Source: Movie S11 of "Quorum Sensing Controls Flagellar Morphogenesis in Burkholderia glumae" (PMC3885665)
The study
The authors examine flagella and the movement of individual cells in wild-type B. glumae (BGR1) and in two quorum-sensing mutants (tofI, strain BGS2; qsmR, strain BGS9), at 28°C and 37°C, using cells taken from different regions of the swimming ring on soft agar plates.

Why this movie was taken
It is one of a set comparing strains, temperatures and sampling regions. It shows the qsmR::Ω mutant BGS9, which lacks a quorum-sensing-dependent transcriptional regulator. Cells were grown for about 20 h at 28°C on 0.3% agar LB plates, taken from the inside (I, centre) region of the swimming ring, and observed in LB broth. Single panel, phase contrast, 40× objective, no fluorescent marker; the bacteria are unlabelled. The methods say each clip ran for 30 s in total; the frame interval is not given. About half of the file's frames are duplicates. No scale bar or clock is visible in the frames supplied.

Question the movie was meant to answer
How, if at all, do individual cells of this mutant from this region move in liquid?

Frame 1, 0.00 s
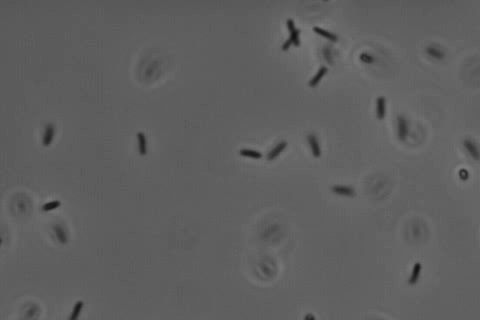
These are Burkholderia glumae cells, rice-pathogenic rods that swim by turning helical flagella with rotary motors in the cell envelope, powered by the ion gradient across the inner membrane. Earlier work in this species links that machinery to cell density: TofI makes the signal octanoyl-homoserine lactone, TofR with bound signal activates qsmR, and QsmR promotes flagellar gene expression through the master regulator FlhDC. BGS9 lacks QsmR, so the experiment asks whether its cells can still move, and how. The sampled cells come from the ring's centre, probably an older, more crowded and nutrient-depleted population than the edge, and have been moved into broth, where agar no longer restrains them.

At this moment the cells are mostly single, intact short rods, so losing QsmR has not visibly disrupted their shape. They point in many directions and lie at different depths: some are sharp, others blurred with halos, and a few compact or ring-like profiles are probably rods seen nearly end-on. A few cells touch or overlap in a small cluster, which could be adhesion or chance crossing. Flagella are too thin to resolve here, and one frame cannot show motility; swimming would require sustained displacement beyond Brownian jiggling and shared drift.

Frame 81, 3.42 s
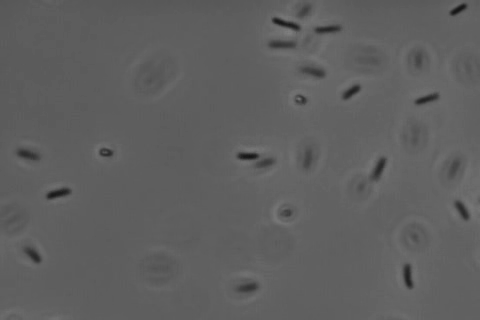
Most BGS9 cells wander and turn rather than swim, as Brownian collisions with broth molecules would produce. Over 3.4 s many end within about one or two body lengths of where they began, in various directions. Reorientation outpaces travel: one mid-field rod turns through a wide arc almost on the spot, while another tips upright into a ring-like profile and tilts again, confirming that such profiles are rods seen end-on. The crossed cells separate, making their contact chance overlap rather than firm adhesion. Most cells therefore show little or no effective thrust.

A few cells fit passive motion less well. A deep, blurred cell glides about five lengths, smoothly and close to its long axis, while a rod near the lower edge covers over three lengths in about 2 s along its own axis, in the opposite direction. One shared flow could not carry both ways, so slow flagellar swimming is probable, although unequal flow at different depths is possible. A rod at left also rocks back and forth four to five times a second with little travel, a regularity that hints at a turning motor.

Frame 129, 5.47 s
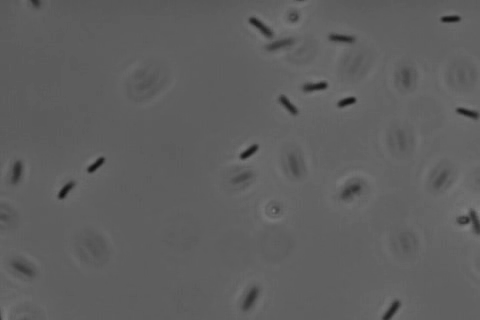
Most BGS9 cells still behave like passive rods, turned and nudged by thermal collisions. The rod near the lower edge swings from lying almost level to steeply upright with little net travel. Two end-on cells tip flat near where they stood, so they are probably free in the broth rather than stuck by one pole, and several blurred cells share a shift of roughly half a body length, pointing to slow bulk drift.

One rod at left is different. It rocks between steeper and flatter poses at nearly every recorded frame, roughly five times a second, and goes briefly end-on, all almost on the spot, while nearby rods turn gradually. Such fast, regular rocking probably reflects a body wobbling as a flagellum turns, so that torque is produced without useful thrust.

Two cells also travel. One near the right edge slides about two lengths, largely along its axis and against the drift, while the deep cell at lower left covers about three lengths the other way. Opposite headings close to the body axes favour weak thrust over a shared flow, but both move at only about 1-1.5 lengths per second.

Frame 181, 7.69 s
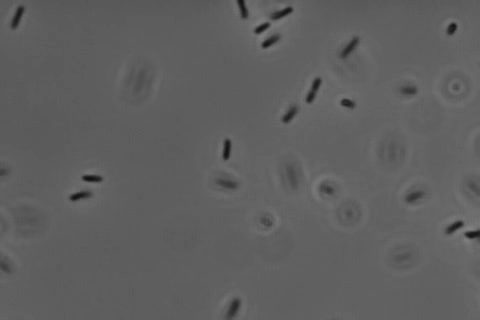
Most BGS9 cells keep turning in place, as Brownian collisions would predict, but at least two rods move too regularly for that. The rocking rod at left tips end-on and lies flat again within about 0.4 s, then keeps changing pose, while its neighbour turns slowly and separately. Near the top, a long rod swings to and fro about one mean heading roughly three times a second. A steady beat like this is not expected from thermal motion and probably reports a body wobbling against a rotating flagellum.

Another pair briefly lines up nearly pole to pole, then re-angles independently, so neither pair behaves like firmly joined cells. A blurred shape right of centre resolves into two cells at different depths. Many cells also shift by roughly half a body length in a similar direction, suggesting continued slow drift.

The deep lower-left cell travels nearly three more lengths along a curved path, and the right-edge rod keeps moving outward against the drift and leaves view. Such persistence makes slow swimming by a few cells likely.

One central rod shows a mid-cell constriction, probably a forming septum, so it may be dividing.

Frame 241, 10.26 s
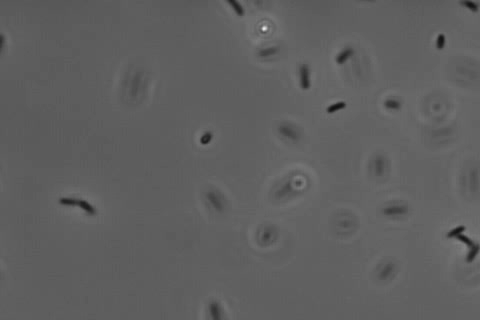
Some BGS9 cells now meet by chance, while a few keep turning under what is probably motor torque. The two left-hand rods stay separate for over a second, then touch near their ends and remain together for the last 0.9 s while their angle opens from a sharp V to a nearly straight line. Such free hinging suggests a loose polar contact, perhaps weak adhesion, or overlap at slightly different depths. In the right-edge trio it is mainly the middle rod that moves: it flips, stands end-on and flattens again within fractions of a second, carrying the group from side by side to a zigzag in about 0.4 s. The long rod near the top keeps rocking steadily, a little over three times a second.

Elsewhere, rods tip end-on and flatten again with little net travel, and many shift up to about one body length with the drift. The deep cell seen earlier slides out at the left edge, still moving close to its long axis. That alignment favours weak thrust over flow.

The constricted central rod turns as one unit without separating, supporting a single cell in slow division.

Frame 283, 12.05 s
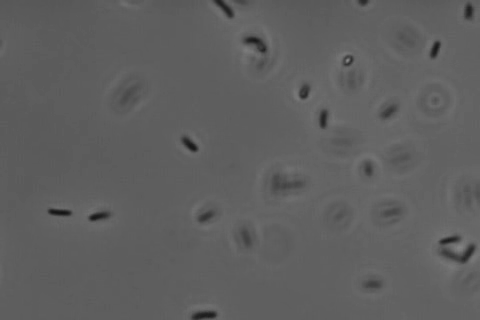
Most BGS9 cells still behave as freely tumbling rods, and one of their contacts has now come apart. The two left-hand rods open to a straight line, then part within 0.6 s and end with nearly a body length between them, so brief contact or overlap is more likely than adhesion. The right-edge trio keeps rearranging from zigzag to parallel to V because its middle rod swings through large angles every 0.2-0.3 s while the outer two turn slowly. Rods of similar size beside it stay steadier, so residual flagellar torque in that one cell is a better guess than thermal motion. The long rod near the top rocks on in the same regular way.

An end-on object near the top tips into focus as a bent body, one part lying flat while the other still points along the viewing axis. It is probably two cells joined pole to pole, perhaps unseparated daughters. The constricted rod turns upright without dividing.

Most cells share a drift of about half a length or more, but one deep cell moves about two lengths against it while another goes two lengths with it. Weak thrust or depth-dependent flow could explain this; neither approaches vigorous swimming.

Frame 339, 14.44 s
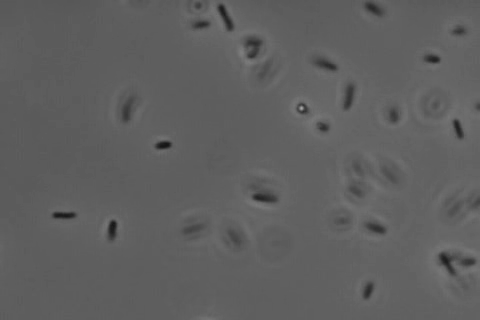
Most BGS9 cells continue to tumble without directed travel, and thermal motion probably carries some of them through depth: several deep cells sharpen while another, lower left of centre, blurs, so individual cells rather than the focus alone are changing. In the upper right, one rod tumbles far faster than that, flipping between flat, steep and end-on about every 0.1-0.2 s, while the rod just below it turns only gently. Such contrast between neighbours of similar size points to residual motor torque in one of them. The long rod near the top still rocks about three times a second, and the middle rod of the right-edge trio keeps flipping without the trio dispersing.

Three overlapping cells right of centre separate again, as expected for chance crossings. The left-hand pair also stays apart, one rod barely moving as its neighbour turns nearly upright. By contrast, the bent pair near the top turns and folds without parting, supporting a flexible polar link, perhaps between daughters.

One short cell entering at the top advances two to three lengths in about 1.2 s, against the weak drift of its neighbours and toward the rocking rod. Weak thrust probably drives it, although local flow is possible.

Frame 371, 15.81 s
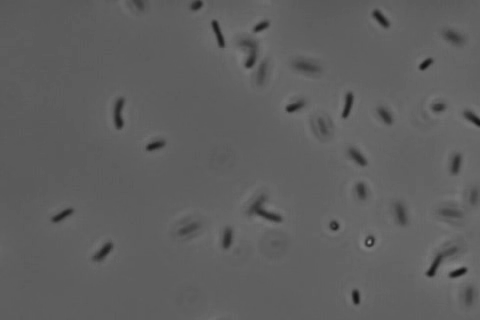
Thermal motion still turns most BGS9 cells almost on the spot, but the clearest movement comes from a few that seem to have working motors. The long rod near the top rocks from one slant through upright to the other and back about three times a second, hardly shifting. The sharp rod of the right-edge trio swings between steep and flat about every 0.2 s while touching or overlapping a blurred neighbour, and the third rod parts by a short gap. Torque within the sharp rod could drive that hinging, so a polar link is uncertain.

The folded pair near the top opens into an arc without parting. A left-hand cell rises into focus as a longer, kinked rod, probably a late predivisional cell or unseparated daughters.

The short cell that entered near the top crosses the rocking rod without sticking and travels nearly three lengths in 1.4 s, against the leftward drift of its neighbours. Its axis keeps turning, yet its course continues, as in a weak, wobbling swimmer. Local flow is less likely because the cells around it do not share the motion.

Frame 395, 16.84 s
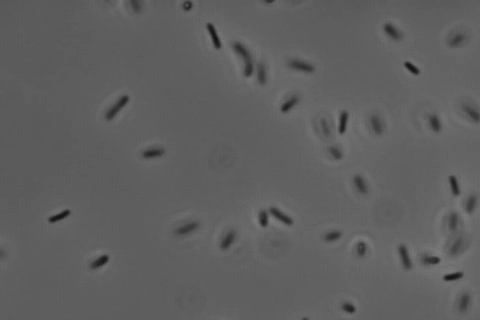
Most BGS9 cells turn gradually under thermal collisions, while the sharp rod at the right edge breaks free of its apparent partner by its own rapid turning. It swings into line with its blurred neighbour, tips end-on, then lies flat again with a clear gap between them, so their contact was probably brief touch or overlap. The long rod near the top keeps up its regular rocking. The bent pair beside it stays joined as it opens into a smooth arc, and the long left-hand cell straightens without parting; both fit unseparated daughters, though the kink may partly reflect tilt. A central pair hinges near its ends, but contact is uncertain.

One rod at lower right advances nearly two lengths in 1 s, steadily and close to its axis. It heads partly the same way as the drift but several times faster than the focused cells around it, so slow swimming is the better explanation. The short cell near the top reaches the field's edge, turns end-on and stops advancing.

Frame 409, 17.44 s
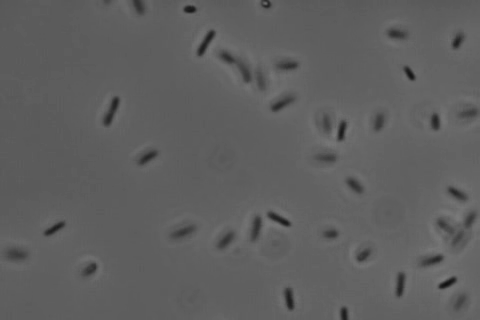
A few BGS9 cells turn far faster than thermal collisions turn their neighbours, and still do not travel. One lower-right rod goes end-on, flat, steep and flat again within half a second with almost no net displacement, while the rods on either side of it barely change heading. The sharp rod near the top reverses its slant on a regular beat of about three swings a second. Motor torque acting on the body without effective thrust would explain both. The long left-hand cell rotates slowly and smoothly, as expected because rotational drag rises steeply with length.

The bent pair near the top now shows a notch between two rods that stay joined, strengthening the case for unseparated daughters. The central pair instead opens a clear gap, so any contact there was brief or only overlap.

Three cells move along steadily. One lower-right rod slides about one length in 0.6 s, roughly along its axis and faster than the weak drift. A rod entering from below moves about as far the opposite way, and a blurred cell entering at the left edge heads inward against the drift. Weak thrust is likely, since they share neither heading nor flow; no vigorous swimmer appears.

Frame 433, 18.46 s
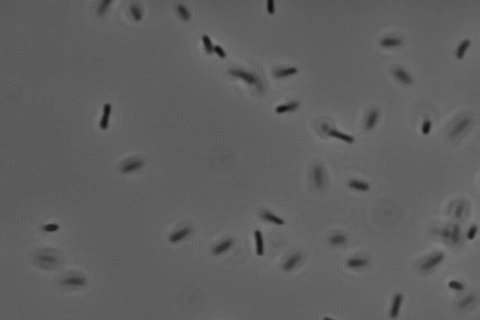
Two BGS9 rods now turn too fast, beside steady neighbours, for thermal motion to be the obvious cause. The lower-right rod swings by roughly 50-90° about every 0.17 s with almost no net travel, and a central rod stands end-on and lies flat again within 0.5 s, while nearby rods of similar length hold nearly the same heading. If playback is real time, residual flagellar torque without effective thrust is the best explanation, perhaps from a short or poorly placed filament. The sharp rod near the top still rocks at its regular beat.

Two cells keep travelling. The rod that entered from below climbs nearly two lengths past neighbours drifting the other way, wobbling as it goes. The blurred cell from the left edge moves over one length inward, also against the drift. Their headings differ by about a right angle, so one flow cannot carry both.

The bent pair near the top parts, and its short upper rod meets the rocking cell. They were either daughters just separating or a long-lived chance contact. The long left-hand cell keeps a narrow waist, fitting a late predivisional cell.

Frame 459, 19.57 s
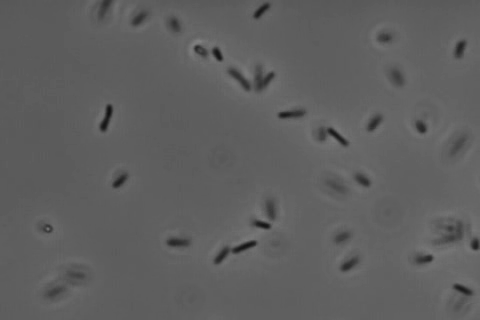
The restless BGS9 rod at lower right now shows its clearest sign of a working motor: it turns in one sense only. From about 18.7 to 19.6 s it sweeps smoothly through a half turn, every step in the same direction, and tips toward end-on with little net travel. Thermal kicks would reverse at random. A rod at upper right also changes slant within about 0.1-0.3 s almost on the spot, while the central rod near them keeps a narrow range of headings and the long waisted cell only rocks.

One deep cell below centre, which entered from the lower edge, travels just over two lengths in 1.1 s, keeping its heading as it passes a focused rod moving the other way. Its body swings throughout, as in a weak, wobbling swimmer. At lower left, the blurred cell that entered from the side passes over a drifting deep neighbour, overlaps it and emerges on the far side, still going inward.

Near the top, the newly met rods hinge, then part as one turns end-on, suggesting brief contact rather than adhesion. Three other rods converge there, at different depths.

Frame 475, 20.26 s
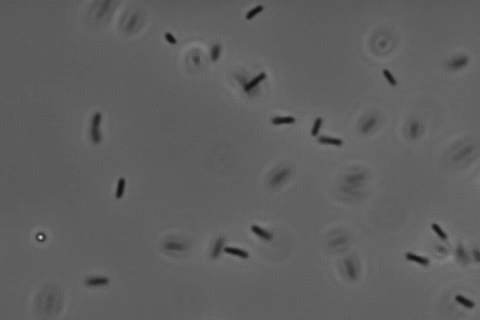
The restless BGS9 rod at lower right keeps spinning without going anywhere. It goes end-on by about 0.1 s, lies flat 0.1-0.2 s later, then sweeps on in the same sense through a steep pose and past upright, moving less than half a length. Repeated sweeps of this kind make residual flagellar torque the likeliest cause, with too little thrust to carry the cell.

The deep cell below centre strengthens the case for slow swimming. It travels nearly one and a half more lengths on the same heading, about two lengths per second, while nearby focused rods drift the other way. Its body swings widely about that course, as a wobbling swimmer's would.

The lower-left glider, now clear of the cell it passed, sharpens into focus as it moves on nearly a length inward, while that neighbour sinks into blur and drifts the other way. The blurred cluster near the right edge also resolves into separate cells as one rod rises into focus. Both fit overlap or loose contact rather than firm aggregation. The long waisted cell bends slightly but does not divide.

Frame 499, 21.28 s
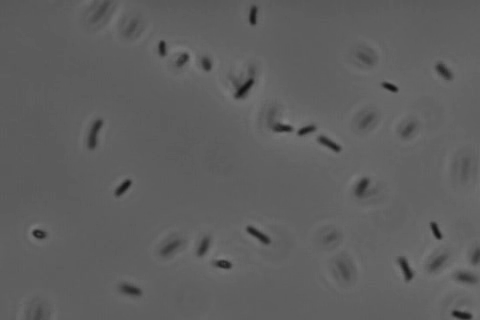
Two BGS9 cells now travel persistently while most still turn in place, so residual thrust in a small minority looks likely. The lower-left glider covers about one and a half lengths in 1 s, steadily and close to its long axis, while several nearby rods shift slightly the other way. The deep cell below centre continues nearly three more lengths on the same heading and passes a focused rod. Its body swings while its heading holds, as in a wobbling swimmer. The two head in different directions, and both go against the drift, which a shared flow cannot explain, though neither is fast.

Another rod, below centre, turns through well over 90° in one sense within 0.7 s before standing end-on, moving less than one length. The restless lower-right rod also keeps turning mostly one way, by tens of degrees per frame. Such one-way turning fits unproductive flagellar torque better than thermal rotation, which should reverse at random. The rod below centre also leaves its blurred neighbour, so they were not firmly joined.

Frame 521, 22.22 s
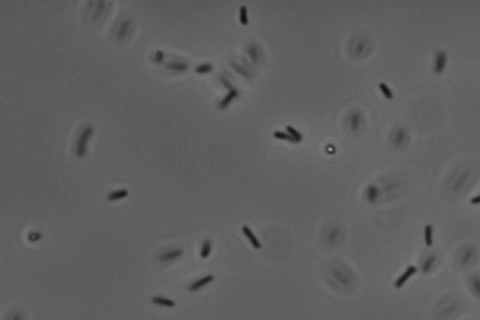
Two BGS9 cells keep their separate courses and are best read as slow swimmers, while most still turn without travelling. The deep cell leaves the central rods and moves nearly three lengths in 0.9 s, steadily, although the focused rods nearby drift slowly another way. It has now held one heading through several intervals, at about two lengths per second. The lower-left rod also continues, gliding about one and a half lengths near its axis against its neighbours' weak drift. Diffusion moves the surrounding cells only about a third of a length per second, so neither course is thermal. Flow at its depth is a weaker alternative for the deep cell, since other deep cells do not share its motion.

The restless lower-right rod, by contrast, goes through large changes of slant almost every 0.1-0.2 s, mostly in one sense and with little net travel, consistent with unproductive torque. Two central rods drift together and overlap in a V, while the third stands end-on for 0.3 s nearby, so lining up did not bind all three. The long waisted cell blurs as it changes depth, still undivided.

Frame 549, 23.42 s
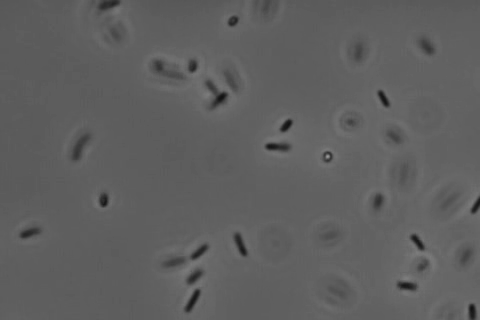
Both slow swimmers among the BGS9 cells hold their courses. The lower-left glider closes on its longer neighbour, overlaps it side to side by 22.8 s and clears it about 0.2 s later. The longer neighbour then falls behind with the general drift, while the shorter rod, probably the glider, moves on past it and begins to blur as it leaves the focal plane. The encounter bent its path but did not stop it, and the two did not stick.

The deep cell moves over two more lengths and reaches the upper edge. It has now crossed the whole field, about 14 lengths in less than 7 s, against the drift of the focused cells. Weak flagellar thrust is the most economical explanation, since other deep cells drift differently, although one at right moves about one length in a similar direction.

The central V opens and its rods separate within about 0.6 s, confirming chance overlap. The upright rod beside them flicks partly flat and returns within about 0.4 s, as Brownian turning or weak torque would allow. The T-shaped pair near the top stays together, so brief attachment is possible there.

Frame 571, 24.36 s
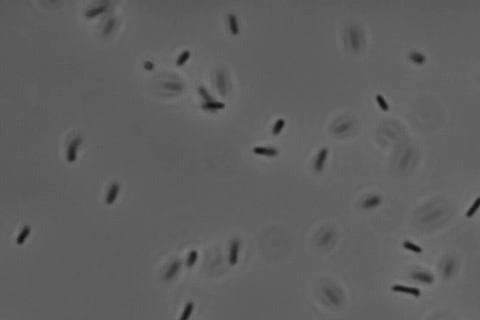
The restless BGS9 rod at lower right now makes the strongest case for torque without propulsion, because its motion repeats. It sweeps in one sense from one slant through upright to the other slant and flat, tips end-on, and returns to its starting pose after about 0.6 s, then begins the same sequence again, while its centre moves less than a third of a length. When flat it is longer than its neighbours and slightly kinked, so rotational drag should slow it, yet the short rod above it turns only gradually. Brownian turning cannot readily produce a repeating, one-way cycle; a flagellar motor driving the body round is the likely cause, with thrust missing or misdirected. Loose tethering to the glass could also hold it in place.

The glider passes between the rods above its former neighbour and continues out of focus, so it is still under way.

Most other cells look passive. The upright central rod tips flat within 0.3 s and then barely turns, while the pair beside it drifts about half a length together. The T-shaped pair near the top still touches as one rod rotates, keeping brief attachment possible.

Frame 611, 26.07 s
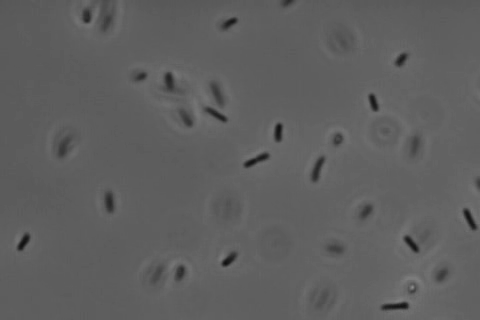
One deep BGS9 cell below centre is probably the earlier glider, now well out of focus and still travelling. It goes about two and a half lengths against the drift of focused rods, curving from its inward course toward the upper edge at roughly 1.5 lengths per second. A curved path held against the drift fits a slow swimmer better than a parcel of flow, though flow at its depth is not fully excluded.

One central cell is probably late in division, since its narrow waist persists whenever it lies flat. It turns by about 30-40° over 1.7 s with both halves aligned, so they are probably still held by a shared envelope at the septum. A lower-left rod stands end-on for about 0.3 s, then lies flat again near where it began.

The T-shaped pair near the top parts within about 0.8 s, making overlap or chance contact more likely than attachment. The restless lower-right rod keeps turning in the same sense, nearly every step, yet shifts about two-thirds of a length with the weak drift of focused neighbours. That argues against tethering to the glass and leaves motor torque in a free cell as the likely cause.

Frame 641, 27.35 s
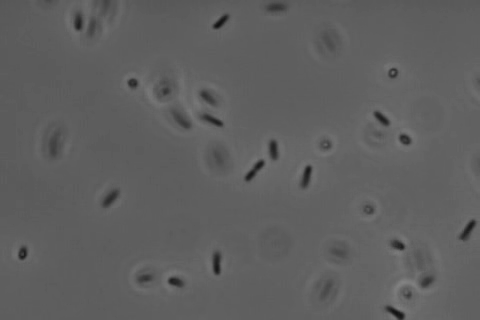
Most BGS9 cells still turn without travelling. The restless lower-right rod again goes round mainly in one sense, through flat, steep, opposite slant and flat, each change taking about 0.1-0.2 s, while its centre stays nearly in place. After many seconds of one-way turning, motor torque without thrust is the likeliest reading. The right-edge rod turns about 100° in one sense over 0.85 s and then partly back, within reach of Brownian rotation.

The waisted central cell swings about 40° in 0.6 s and partly returns, so it too can turn fairly quickly. Its halves stay aligned and the waist remains, supporting a late predivisional cell that has not separated.

The deep cell below centre, probably the glider, keeps its new heading for about two more lengths while focused rods drift roughly the opposite way. At about 1.6 lengths per second it is still slow. A deep cell at right moves about one length the other way, while others barely move, so no common flow accounts for its course and weak thrust remains the better explanation.

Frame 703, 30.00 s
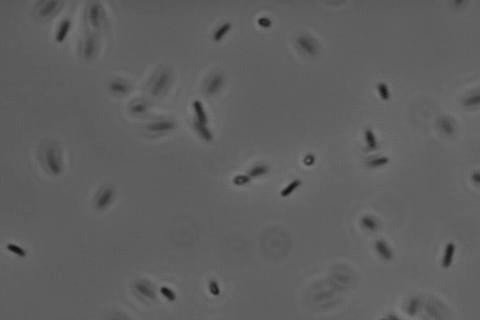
The BGS9 cells reach the end of the clip mostly tumbling and drifting, with no vigorous swimmer. The upper-right rod goes from end-on to flat, steep, flatter and steep again, while many focused cells share a drift of roughly half to one and a half lengths in 2.65 s. The long waisted cell tips end-on beneath its neighbour and stays foreshortened, so its septum cannot be followed and no division is seen.

The deep cell below centre, probably the glider from the left edge, passes behind two focused rods and emerges beyond them, covering about three lengths on nearly the same heading against the drift. It has now travelled for about 13 s, so weak thrust is likely. The two rods it passed swing end-to-end, probably by chance contact.

Overall, most of these cells have little effective propulsion, but a few still swim slowly or spin, so losing QsmR has not removed every working flagellum. In a companion clip, the same mutant from the ring's edge mostly swims, at about three lengths per second, so the centre's conditions also matter. Whether flagella here are few, short or poorly driven needs flagellar imaging.

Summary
*B. glumae* swims by turning helical flagella with ion-driven motors. Earlier work in this species places QsmR between TofI/TofR quorum sensing and FlhDC, the master activator of flagellar genes, so BGS9 cells might build few working flagella. Throughout the 30 s most cells remain intact rods that turn far more than they travel, shifting only about a third of a length per second, as thermal collisions and slow drift would produce. Contacts are mostly brief: the crossed cells separate by 3.4 s, and a left-hand pair touches near 9.4 s and parts by about 11 s. A minority is active. A rod near the top rocks about three times a second from 5 to 18 s, and a right-edge rod, in a trio from 9 s and alone by 17 s, spins largely one way almost on the spot until 27 s. A few cells swim slowly, at one to two lengths per second: a deep cell (0-8.7 s), one that crosses the field from the lower to the upper edge (17-23.7 s), and one that enters at left and travels from 17 to 30 s. No division is confirmed.

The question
The movie answers largely. Most BGS9 cells from the ring's centre do not swim, and a few swim slowly or turn under what is probably motor torque. Motility is impaired, not abolished, if playback is real time. In companion clips, taken as 30 s each, typical tracked wild-type centre cells swim at about seven lengths per second and BGS9 cells from the ring's edge at about three; here only about 5% of tracks exceed 1.5. Loss of QsmR alone therefore does not stop swimming; its combination with age, starvation or conditions at the centre probably does. Quorum-sensing mutants grown to stationary phase in LB at 37°C can depolarise their membranes (PMC8546246), which would starve motors of drive, but whether that happened here at 28°C is unknown. The clip cannot separate missing flagella from idle motors.

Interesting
First, some cells show torque without travel. The right-edge rod repeats one pose sequence in about 0.6 s near 24 s, and the rod near the top keeps a steady beat, while neighbours turn slowly. A short, single or misplaced flagellum could do this. Confidence is moderate to high for motor torque, low for its cause. Stain flagella, film faster and compare uncoupler-treated cells.

Second, the slow swimmers imply that some cells make working flagella without QsmR. This fits the qsmR mutant's normal pellicles at 28°C, which swimming-defective mutants could not form (PMC6978641). Confidence is moderate to high; track cells in three dimensions with passive beads and compare a flagellin-null mutant.

Third, some cells are long and waisted, and a bent pair stayed together from about 12 to 17.4 s before parting by 18.5 s. Some centre cells may still be dividing, or daughters may separate slowly. Confidence is moderate for the waisted cells and low for the pair, which could be chance contact. Membrane staining and longer time-lapse would test this.

